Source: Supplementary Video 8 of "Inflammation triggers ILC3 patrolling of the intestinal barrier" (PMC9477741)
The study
The authors use intravital two-photon microscopy in anaesthetised mice to film ILC3s in the small intestine, and test how T cells, inflammation, microbiota and chemokines affect their behaviour.

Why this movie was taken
It is part of the test of chemokines. The terminal ileum of a Rag2−/− RorcGFP Il22TdT mouse, which lacks T and B cells, is opened and its villi are filmed before and after intravenous injection of blocking antibodies against CXCL12, CXCL16, CCL21 and CCL25. Green is RorcGFP, marking ILC3s; red is Il22TdT, reporting Il22 expression; blue is Hoechst, a nuclear dye injected with the antibodies to confirm the injection. Images are 2D projections of a volume typically 40–60 µm thick, typically taken every 60 s. Title cards mark the parts; the first reads 'Before injection'. The printed clock, apparently min:s, ends at 119:00; whether it restarts at injection is unsure. Scale bar 50 µm. An isotype-control movie exists separately.

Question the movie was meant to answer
Does blocking these four chemokines affect the behaviour of ILC3s in the villi, and if so, how and when?

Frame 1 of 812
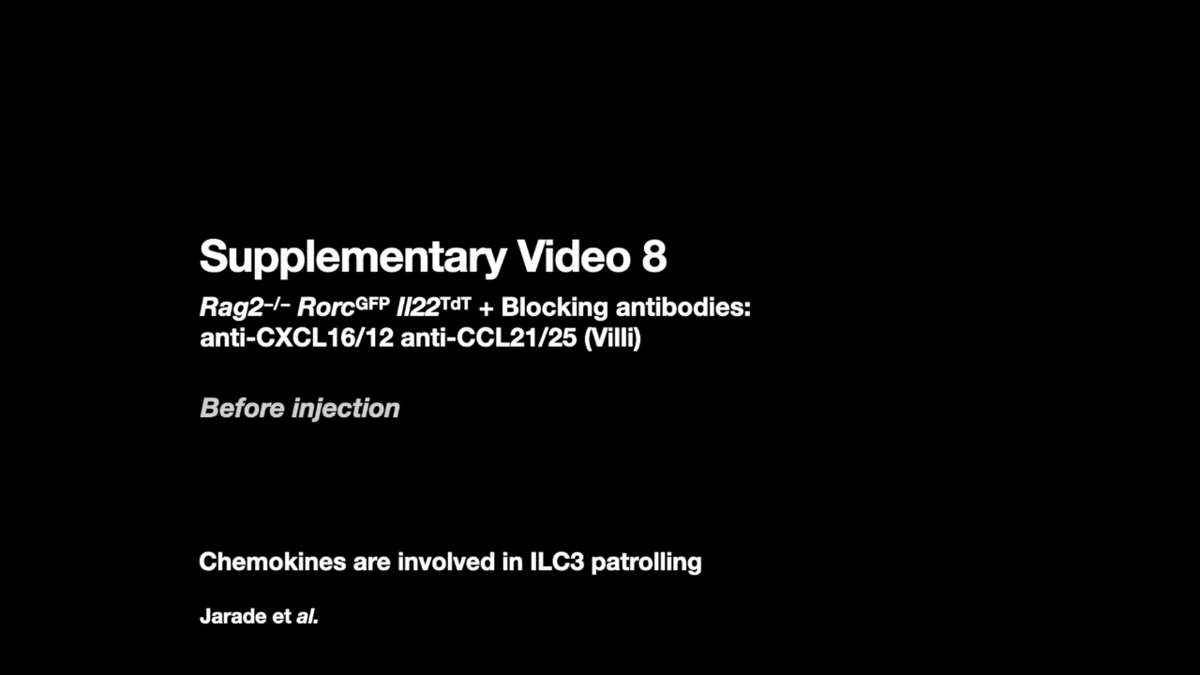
The system is the villus of the terminal ileum, where group 3 ILCs live in the lamina propria beneath the epithelium. From other work, these cells sense IL-23 and IL-1β from myeloid cells and release IL-22, which drives epithelial cells to make antimicrobial proteins and repair the barrier. Because this Rag2−/− mouse lacks T cells, RorcGFP should report ILC3s without RORγt+ T cells, and Il22TdT shows which of them express Il22. Without adaptive lymphocytes, ILC3s are known to be more strongly activated by the microbiota.

The four targeted chemokines have known receptors: CXCR4 for CXCL12, CXCR6 for CXCL16, CCR7 for CCL21 and CCR9 for CCL25. Stromal, myeloid, lymphatic endothelial and epithelial cells are typical sources. Receptor signalling through Gαi can polarise actin and drive crawling, so blockade could slow ILC3s, make them wander less far, or change their direction. If their movement is intrinsic or uses other cues, it should persist.

The tissue's state cannot yet be judged, since this frame shows no cells, only the "Before injection" card. The coming sequence should therefore give the unblocked baseline. The card's statement that chemokines are involved in ILC3 "patrolling" is the authors' conclusion, still to be weighed against the cells' behaviour.

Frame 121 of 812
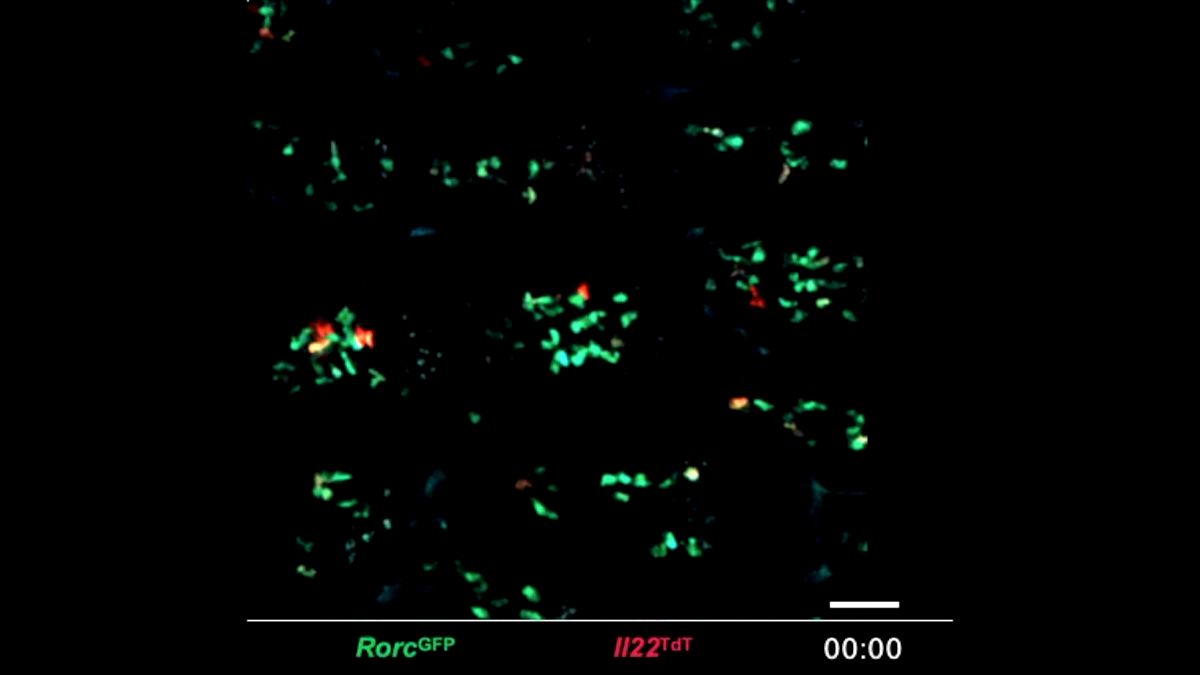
At baseline, before any blockade, the ILC3s populate the lamina propria in discrete groups. RorcGFP+ cells cluster in patches roughly 60–80 µm across, separated by dark gaps. Each patch is probably one villus core, and the gaps are unlabelled epithelium and lumen.

Only a minority of the cells report Il22. A few are strongly Il22TdT+, some overlapping with RorcGFP, while most RorcGFP+ cells show little or none. Even without T and B cells, then, Il22 expression looks uneven, perhaps because the activating cytokines are delivered locally. Cells that look Il22TdT-only may have dim GFP masked by the bright reporter, or may be another Il22-expressing or autofluorescent cell type.

Many ILC3s are elongated or bent rather than round, which fits crawling or squeezing through stroma, but a single time point (00:00) cannot show movement. The faint Hoechst-channel signal precedes injection, so it is probably tissue background, and only a clear rise above it would confirm delivery.

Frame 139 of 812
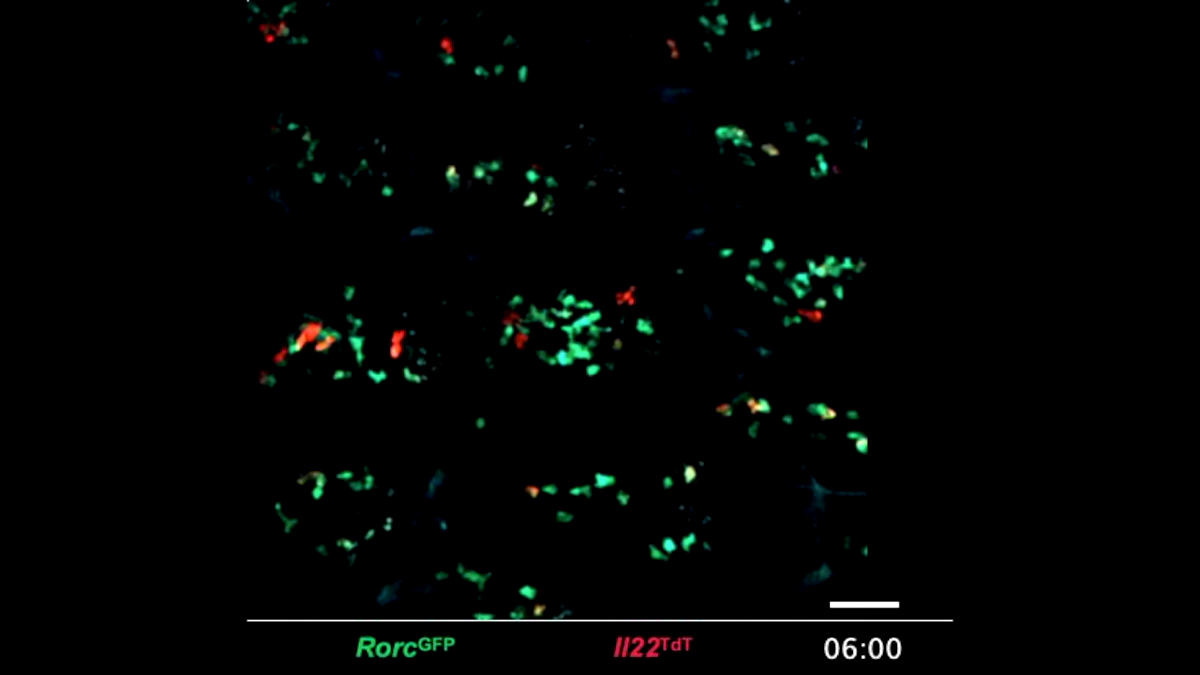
Before any blockade, the ILC3s are already crawling actively through the lamina propria. The Il22TdT+ cells are the easiest to follow. One leaves the upper edge of the central cluster and another the flank of the neighbouring cluster, each ending about 25–30 µm away in 6 minutes, or roughly 4–5 µm/min. The first changes from compact to stretched to branched, as expected of amoeboid crawling driven by actin remodelling. Faint background structures hold their places, so tissue drift does not explain this. Motility is uneven: an isolated round RorcGFP+ cell scarcely moves.

Il22TdT+ cells also emerge at the central cluster's near margin. They probably moved in from another depth, since newly induced tdTomato would need longer to mature.

Cells spread into space beside the left-hand cluster, so my earlier reading of the dark gaps needs correcting: some are probably sparsely occupied lamina propria. This is the baseline for the blockade, but it does not yet show whether chemokines drive the crawling.

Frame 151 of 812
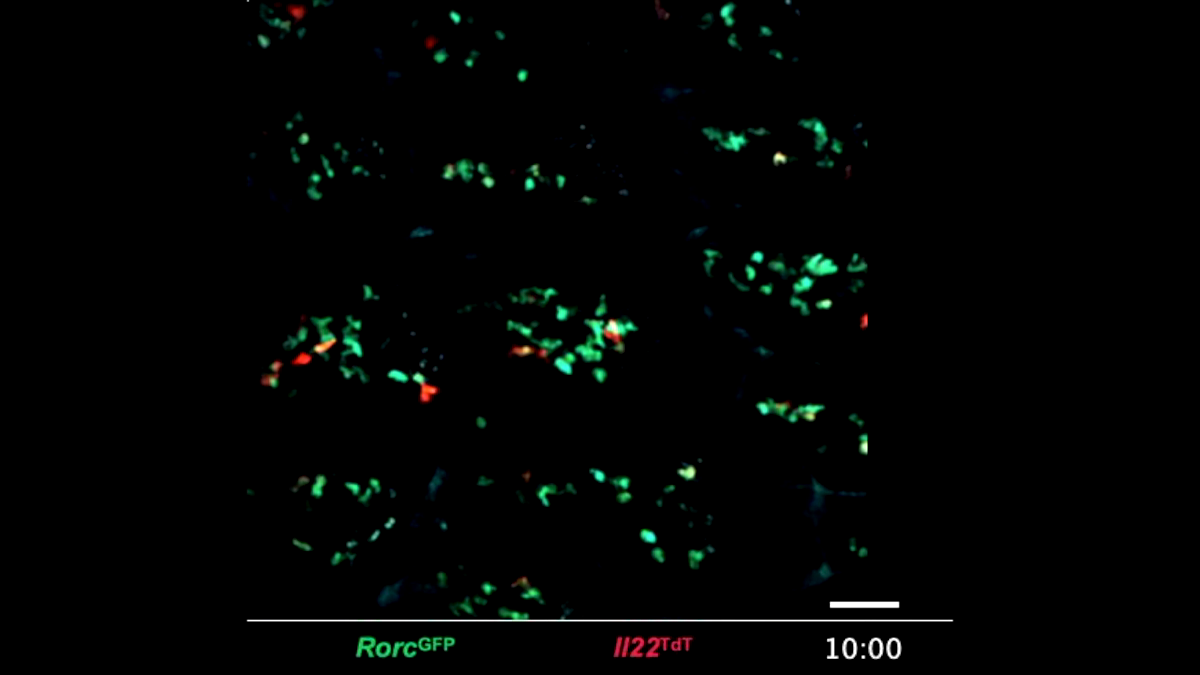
The ILC3s are patrolling within persistent territories rather than dispersing, and no rise in Hoechst signal suggests the injection has been given. One Il22TdT+ cell runs about 40 µm along a nearly straight path beside the left-hand cluster, roughly 10 µm/min, changing shape as it goes and ending against RorcGFP+ cells. Another crosses a similar distance along the lower side of the right-hand cluster to the field edge. The cell I described as leaving the central cluster instead turns back into it, so it was an excursion, and my 4–5 µm/min net estimate understates how fast these cells can crawl.

Cells in the clusters change neighbours while the clusters keep their places, so the lamina propria probably confines movement, with stroma or local cues steering it. The meeting with RorcGFP+ cells may be real contact or overlap in the projected depth. The round RorcGFP+ cell and background structures stay fixed, which again excludes drift. Chemokine dependence remains untested.

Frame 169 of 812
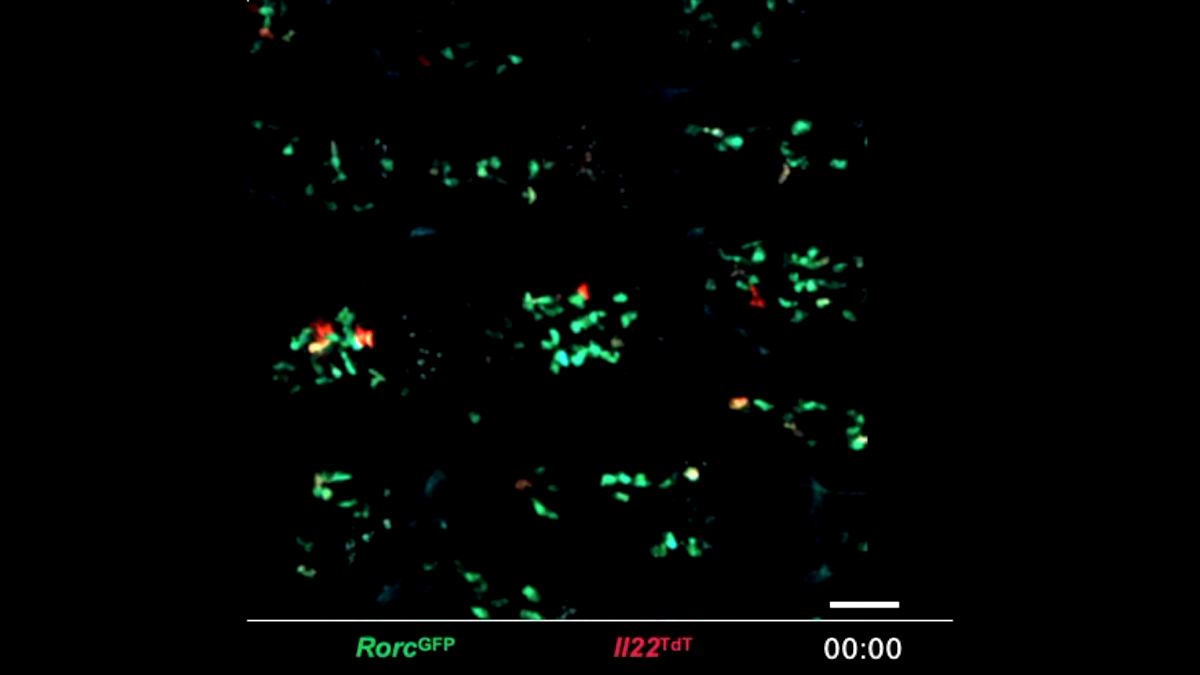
During the last minutes of the baseline recording, ILC3s keep patrolling at full speed and several reverse, so their straight runs look like legs of back-and-forth searching, not migration toward a fixed source. The Il22TdT+ cell that reached the RorcGFP+ cells beside the left-hand cluster moves little for about 2 minutes, then crawls back toward that cluster at roughly 10 µm/min, covering about 45 µm by 15:00. The RorcGFP+ cells stay near the meeting place, then stretch out behind it, still touching or overlapping it at 15:00. They may interact, or simply share a path through the stroma. The runner below the right-hand cluster waits at the field edge until 13:00, then heads back inward at about 9 µm/min.

In the central cluster, an Il22TdT+ cell probably crosses inward from one flank while RorcGFP+ cells gather into denser groups.

The clock then returns to 00:00 and every cell is back in the position and shape it had at the start. The same baseline is being shown again, so this jump is not an event in the tissue. Hoechst has not risen.

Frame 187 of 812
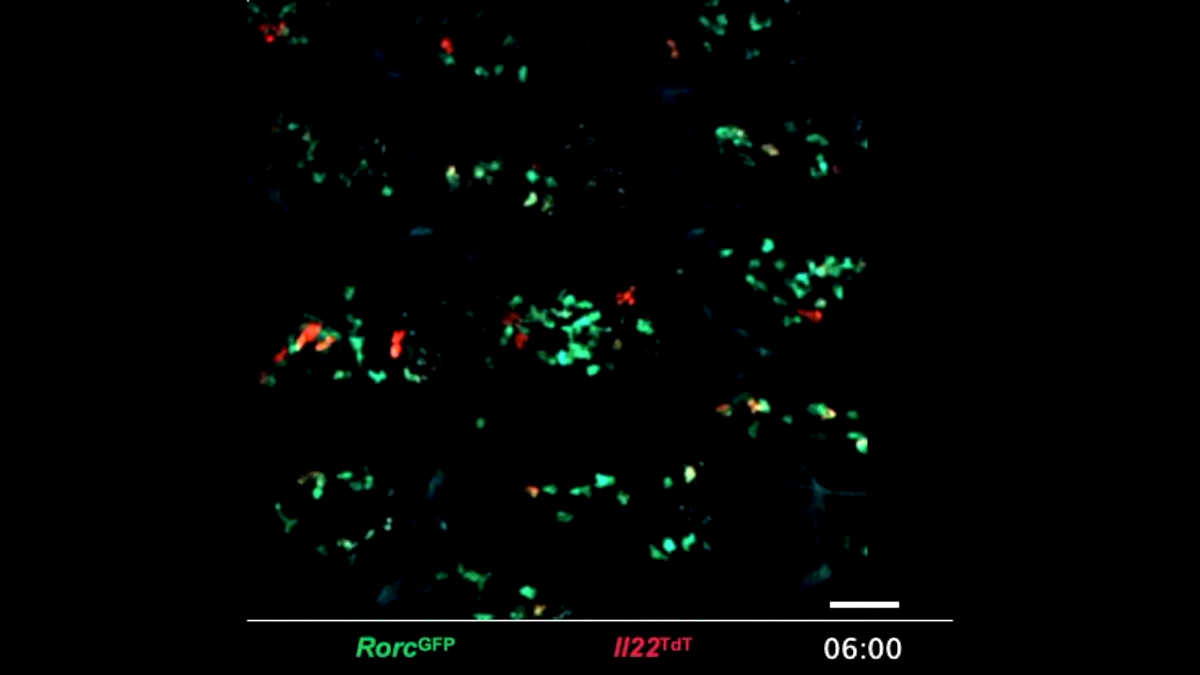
ILC3s patrol in a stop-and-go way that suggests alternating pauses and actin-driven runs. These are the first six minutes of the baseline shown a second time, so they add detail but no new observation time. One Il22TdT+ cell in the right-hand cluster lingers for about 3 minutes, then runs about 40 µm along the cluster's lower side, near 14 µm/min. A dimmer one appears beside the central cluster at 02:00, stretches out and joins its RorcGFP+ cells by 05:00, at roughly 12 µm/min. The one creeping outward along that cluster's far edge averages about 7 µm/min over 5 minutes, so speeds differ widely among cells.

From the left-hand cluster, an Il22TdT+ cell moves about 25 µm into the sparsely occupied space beside it, and RorcGFP+ cells spread the same way. That space is therefore probably accessible lamina propria that cells visit in turn.

Hoechst remains flat, as it should before injection. Because this is a repeat, it says nothing about how cells respond to antibody.

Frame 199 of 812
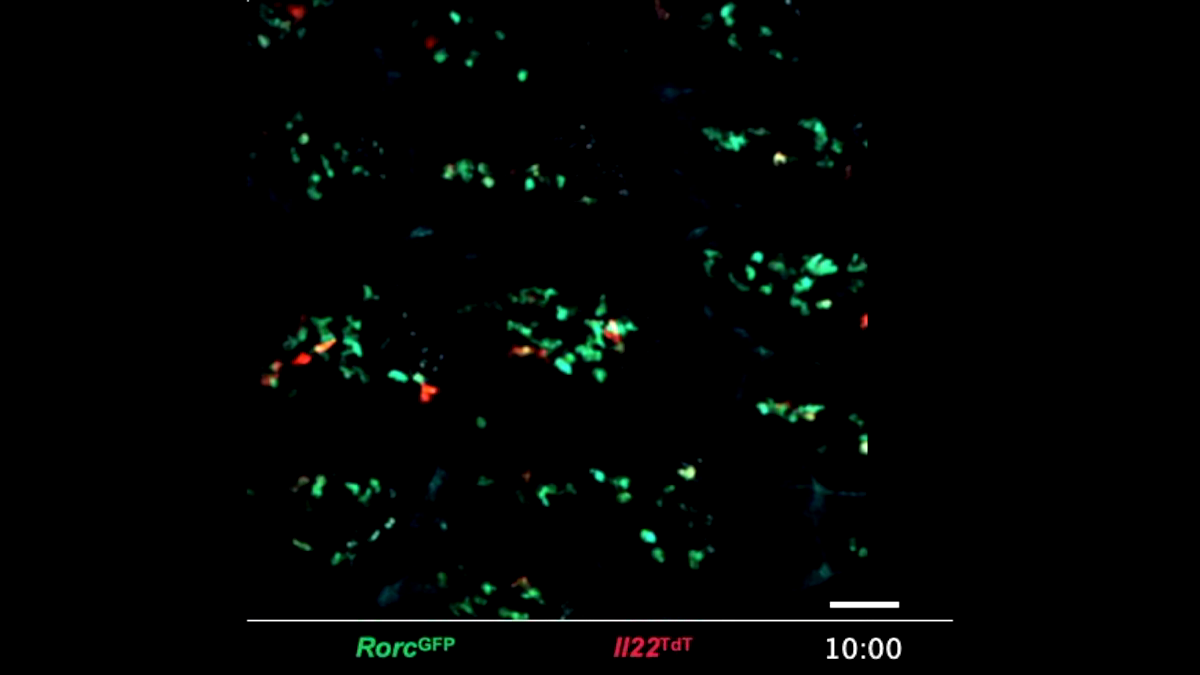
Some ILC3s make sustained directional runs while others turn locally, still within the replayed baseline, now its minutes 06:00 to 10:00. These are the same runs already described, not a second set. The Il22TdT+ cell that left the left-hand cluster covers about 40 µm along a nearly straight path in 4 minutes. It overlaps a RorcGFP+ cell at 09:00 and is past it by 10:00, while that cell barely shifts, so contact at that moment could be real or merely a crossing in depth. The Il22TdT+ runner below the right-hand cluster keeps its heading, at roughly 9 µm/min, until it reaches the field edge.

The cell creeping outward from the central cluster instead stretches, reverses and moves about 25 µm back among RorcGFP+ cells. Those RorcGFP+ cells reshuffle and open a gap inside the cluster, but its territory holds. Straight runs and local turning by cells only tens of micrometres apart suggest that each cell sets its own course within shared boundaries, with no common directional cue evident.

Hoechst stays flat and the round RorcGFP+ cell remains fixed, so drift does not explain the movement.

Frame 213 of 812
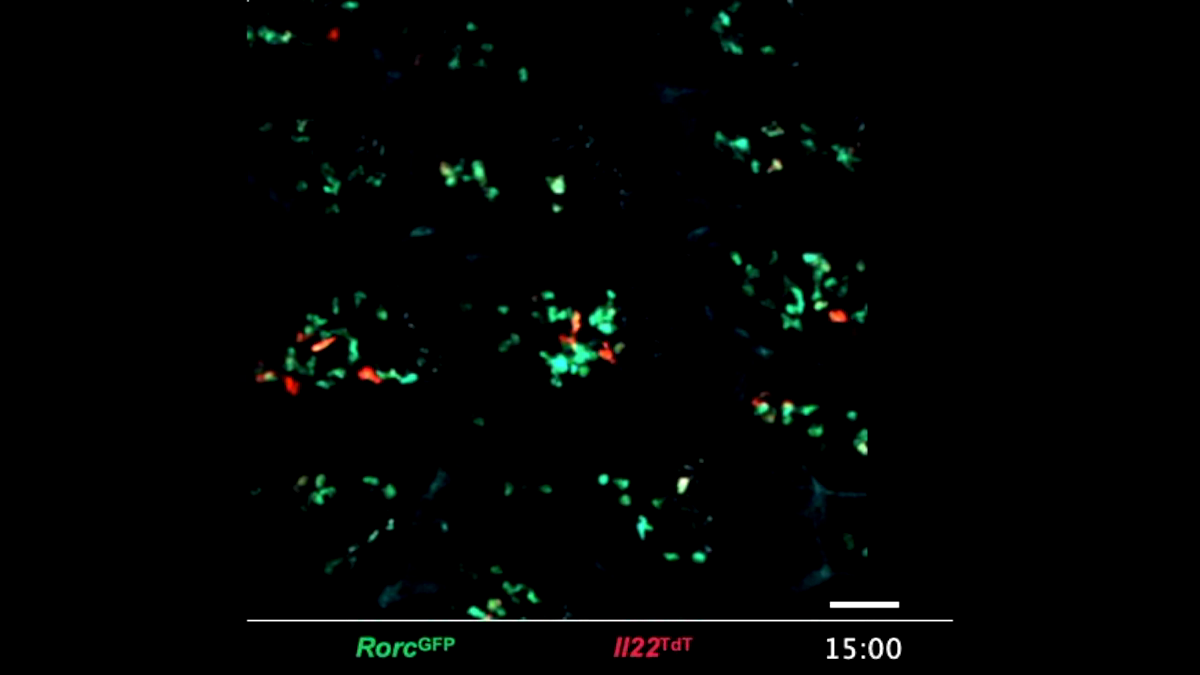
The replayed baseline ends with ILC3s patrolling as vigorously as at its start, so these 15 minutes set the reference for the whole experiment. Over 5 minutes a typical tracked RorcGFP+ cell shifts about 6 µm. Roughly a quarter move more than 10 µm and about a third stay within 5 µm, so a mixture of travelling and lingering cells is normal here. Automated linking loses some fast cells, which makes these distances conservative.

The reversals seen the first time recur because the images are the same: the Il22TdT+ cell beside the left-hand cluster turns back and RorcGFP+ cells stretch out behind it, and the runner at the field edge heads inward. Such turns let a cell re-sample the same stretch of lamina propria, which would suit surveillance, but their purpose is a guess.

In the central cluster, RorcGFP+ cells end in denser groups, showing that crowding can arise without blockade. Hoechst remains flat.

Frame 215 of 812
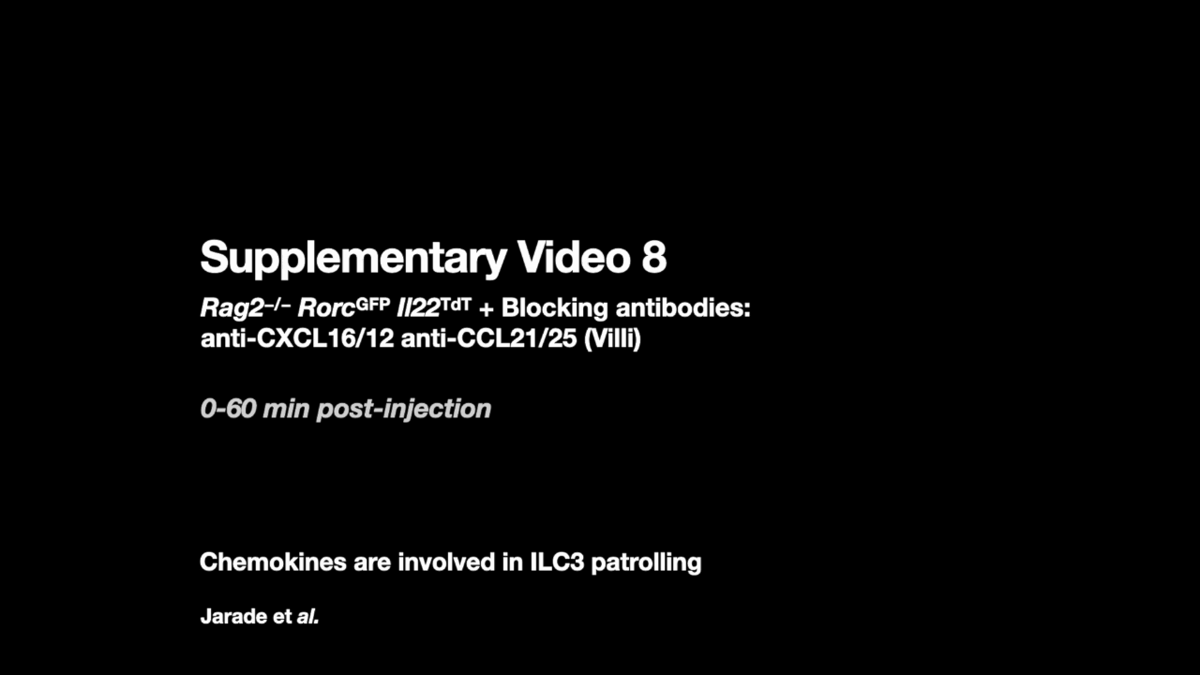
No cells are shown in this frame, but its "0–60 min post-injection" card settles that everything so far is unblocked baseline: one 15-minute recording, shown twice. Its vigorous crawling therefore says nothing about resistance to blockade, and its flat Hoechst signal is what an uninjected mouse should show. Baseline includes pauses, runs of roughly 10 µm/min, reversals and reshuffling within persistent territories.

The next segment should show the first hour after the antibodies are given. Hoechst is small and should reach nuclei quickly, whereas IgG must leave the villus capillaries and neutralise chemokine, some of it probably held on matrix and cell surfaces. A Hoechst rise would thus confirm injection, not complete neutralisation, and any effect may lag behind it. Lost chemokine input could shorten runs, lengthen pauses or round cells up; unchanged patrolling would point to other cues, intrinsic motility or incomplete blockade.

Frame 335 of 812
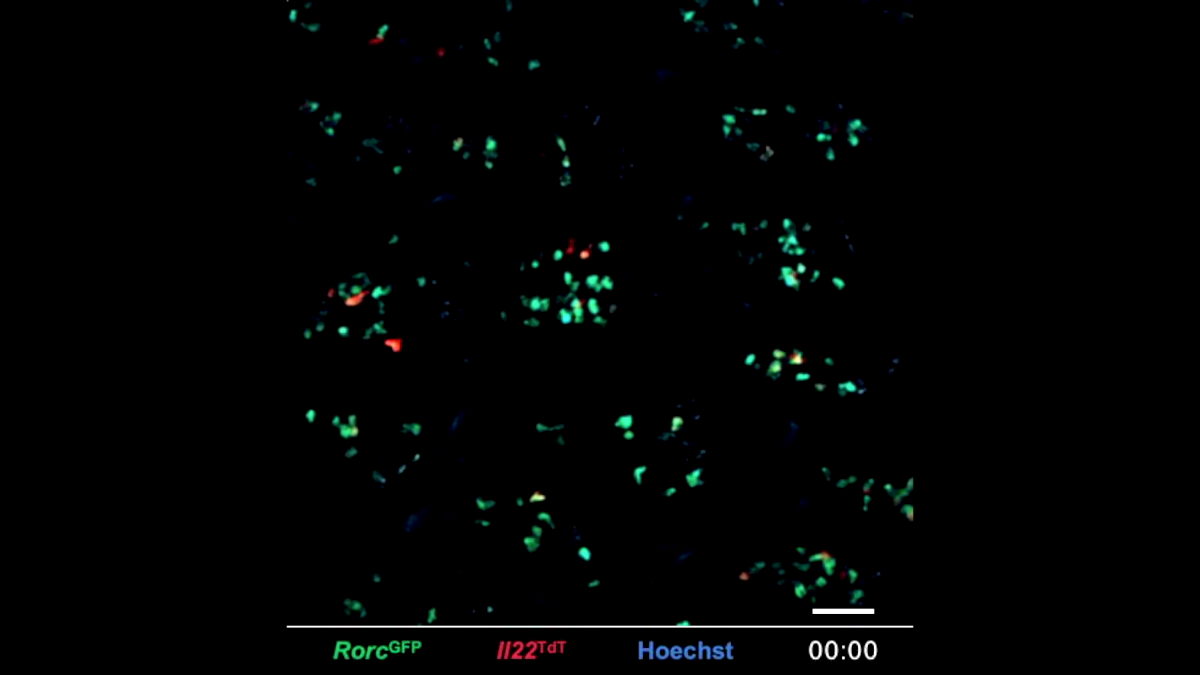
At the start of the post-injection recording, the ILC3s still occupy separate territories in the lamina propria, as expected before antibody could have had much effect. RorcGFP+ cells form many groups, the central one about 75 µm across, so the clustered layout persists. Il22 expression also remains uneven: a few cells are strongly Il22TdT+, and most RorcGFP+ cells show little or none.

Cell shapes are mixed. Beside the left-hand group, one Il22TdT+ cell is stretched to about 25 µm and another is wedge-shaped, which suggests motile, polarised cells, while many RorcGFP+ cells look compact. One time point cannot show whether the compact cells have stopped or are pausing.

The clock has returned to 00:00, probably marking injection, so individual cells cannot be matched to those at baseline. Hoechst shows only faint specks and elongated patches between groups, without widespread nuclear labelling. Delivery is therefore still unconfirmed, and this is best taken as the starting point against which any slowing should be judged.

